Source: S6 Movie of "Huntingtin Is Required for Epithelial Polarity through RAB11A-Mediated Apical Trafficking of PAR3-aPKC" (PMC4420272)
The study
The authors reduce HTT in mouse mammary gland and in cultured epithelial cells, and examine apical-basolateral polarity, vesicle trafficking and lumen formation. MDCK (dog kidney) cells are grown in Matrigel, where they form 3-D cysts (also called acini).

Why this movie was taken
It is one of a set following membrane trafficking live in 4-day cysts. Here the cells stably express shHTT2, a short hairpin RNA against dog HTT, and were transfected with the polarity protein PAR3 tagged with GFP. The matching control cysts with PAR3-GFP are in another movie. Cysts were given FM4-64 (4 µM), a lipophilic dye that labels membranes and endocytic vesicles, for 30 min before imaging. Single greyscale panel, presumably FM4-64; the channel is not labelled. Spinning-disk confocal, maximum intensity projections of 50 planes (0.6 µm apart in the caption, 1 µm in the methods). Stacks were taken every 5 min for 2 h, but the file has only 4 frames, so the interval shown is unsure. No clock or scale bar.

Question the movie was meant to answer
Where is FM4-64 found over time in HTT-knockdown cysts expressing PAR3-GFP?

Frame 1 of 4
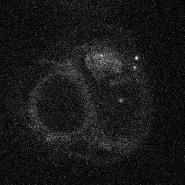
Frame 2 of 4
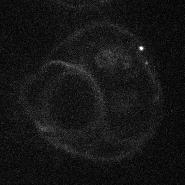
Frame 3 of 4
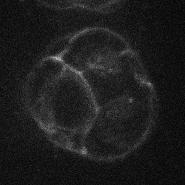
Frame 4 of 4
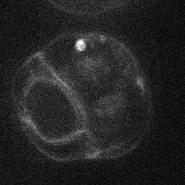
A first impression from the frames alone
Dye reaches the misplaced space last, in an outside-in order, while the space keeps its size. Seen: the basal contour is clear by frame 2 and the lateral borders are strongest from frame 3. The off-centre space has only a hazy surround until frame 4, when it gains a sharp, nearly complete rim. By eye it stays about a third of the cyst's width. Established: tight junctions block surface diffusion of FM dye to apical membrane, so a sealed lumen should normally be labelled through endocytosis and transcytosis. Inference: if this is a lumen, HTT-depleted cells with PAR3-GFP may still carry some dye to apical membrane, but to an eccentric site. This would separate apical delivery from choice of lumen position. The late rim without expansion would also suggest that dye turnover and lumen growth are uncoupled. A depth change between frames could mimic the whole order.

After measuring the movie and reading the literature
Late dye rim seen; outside-in order unproven
In one kidney-cell cyst lacking huntingtin, a dark off-centre space has a crisp dye-labelled edge in the last of four images, but a hazy closed ring is already there in the first and the optical plane changes between images, so the movie cannot show when dye reached that edge.

What could not be tested comes first: there are no raw z-stacks for a fixed-plane time course, and no usable apical, junction or DNA marker in the live cyst. The finding rests on one cyst and four frames.

When a cyst is bathed in a membrane dye, outer and side membranes should label first, and the sealed inner membrane late. The first reader saw this order around an off-centre dark space in a huntingtin-depleted cyst.

Part of it holds. In frame 4 the space has a closed rim, 44.7 grey levels above its interior against a noise of 1.4, with a narrower bottom arc than before (7.5 against 9.5-11 px). The space does not grow: peak-to-peak diameter stays at 57-61 px.

The order is not established. Frame 1 already has a hazy ring on 72 of 72 rays, with the basal outline barely visible. Rim signal rises unevenly, 1.6-fold from first to last frame, against a steady five-fold in the PAR3 control. Some measurements go the other way. From frame 2 to 4 the rim does gain on the basal outline (1.11, 1.25, 1.75), and the control also has a frame-1 haze and an early dip in this ratio. So late labelling is not excluded either.

The main problem is depth. A neighbouring cyst comes into focus and out again, borders and puncta change, and frames correlate at 0.34-0.47. Figure 5B prints the same cyst in other sections: its 60 min panel shows a clearer rim than movie frame 3. This partly meets the reader's refuter, although a rim at 60 min would still follow basal label at 40 min. That depth created the order is inference.

By the figure's bar the space is about 16-19 um wide, too large for a normal nucleus, and one fixed cyst of this genotype contains DNA-free spaces. An ectopic lumen is most likely; a vacuole, or a rim partly of lateral membrane, remains possible.

The paper describes outside-in labelling in controls and says the apical membrane is not labelled after huntingtin loss, with no rescue by PAR3. It does not discuss the rim visible in its own panel. Crisp late rims appear in 3 of 4 knockdown cysts: S6, and by eye S2 and S3, but not S14. This is a modest lead that delivery may be slowed rather than abolished. Separation of lumen position from apical identity is already described for PRL-3 (PMC5117205). As stated, the timing claim is confounded by changing depth.

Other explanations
1. Real delayed basolateral-to-apical dye delivery at a misplaced lumen (about 30%; can coexist with the plane change). For: sharper rim in frame 4, rim/basal rising over frames 2-4, same order in controls S1 and S5. Against: changed plane; weak and uneven rise from frame 1.
2. A large vacuole inside the left-hand cell rather than a shared lumen (about 15%). For: in frames 2-3 the space lies within what looks like one cell's outline. Against: its size, and cells may share it out of plane.
3. Rim made of basolateral membrane: the long lateral border on the right and a thin neighbour's folded border at the bottom coming into focus (about 20%). For: the right rim merges with the lateral border; the bottom arc ends at a junction. Against: a separate basal outline lies outside the rim in frame 4.
4. Nucleus with perinuclear haze (about 5%). Against: 16-19 um width and the crisp rim.
5. Sub-apical vesicles without membrane labelling, the paper's reading: fits the haze of frames 1-2, weak for frame 4.
6. PAR3-GFP bleed-through making the frame-1 ring (about 5%; not testable).
Percentages overlap because several can hold together.

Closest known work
PMC4420272 (source; opened by passages): nearest. Prints this same cyst with its rim (Fig 5B) and describes outside-in labelling in controls; differs in saying that the apical membrane stays unlabelled in knockdown.
PMC5117205 (PRL-3; opened by passages): MDCK cysts with ectopic, fully polarised lumens, a failure of lumen position rather than of overall polarity. Same separation that the reader infers; no FM dye, no HTT.
PMC13547361 (vacuolar apical compartments; opened by passages): relevant to the vacuole rival; no FM4-64 passage found.
PMC4736046 (CLIC4; opened by passages): only a reference-list hit; not close.
PMC4822036, PMC4976216, PMC4936696: search abstracts only; leads, not tests.
Left as new: only the possibility that HTT-depleted cysts label misplaced lumens late. Six searches found no paper reporting FM4-64 at an ectopic lumen.

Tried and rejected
Rim/basal ratio for S4 and S15 late frames: rejected because the trace jumps to the bright apical ring. S1 frame-1 and S14 rim traces are imperfect, so only S6 and S5 numbers are leaned on. The non-monotonic rim/basal ratio as evidence against late delivery: dropped, because control S5 dips too. The frame-1 ring as a refutation: weakened, because S5 has one too. GFP inset zooms: too dim to measure. Nucleus: unlikely on size. "Artefact" here means that the order is confounded by depth; that depth created it is inferred, not shown.

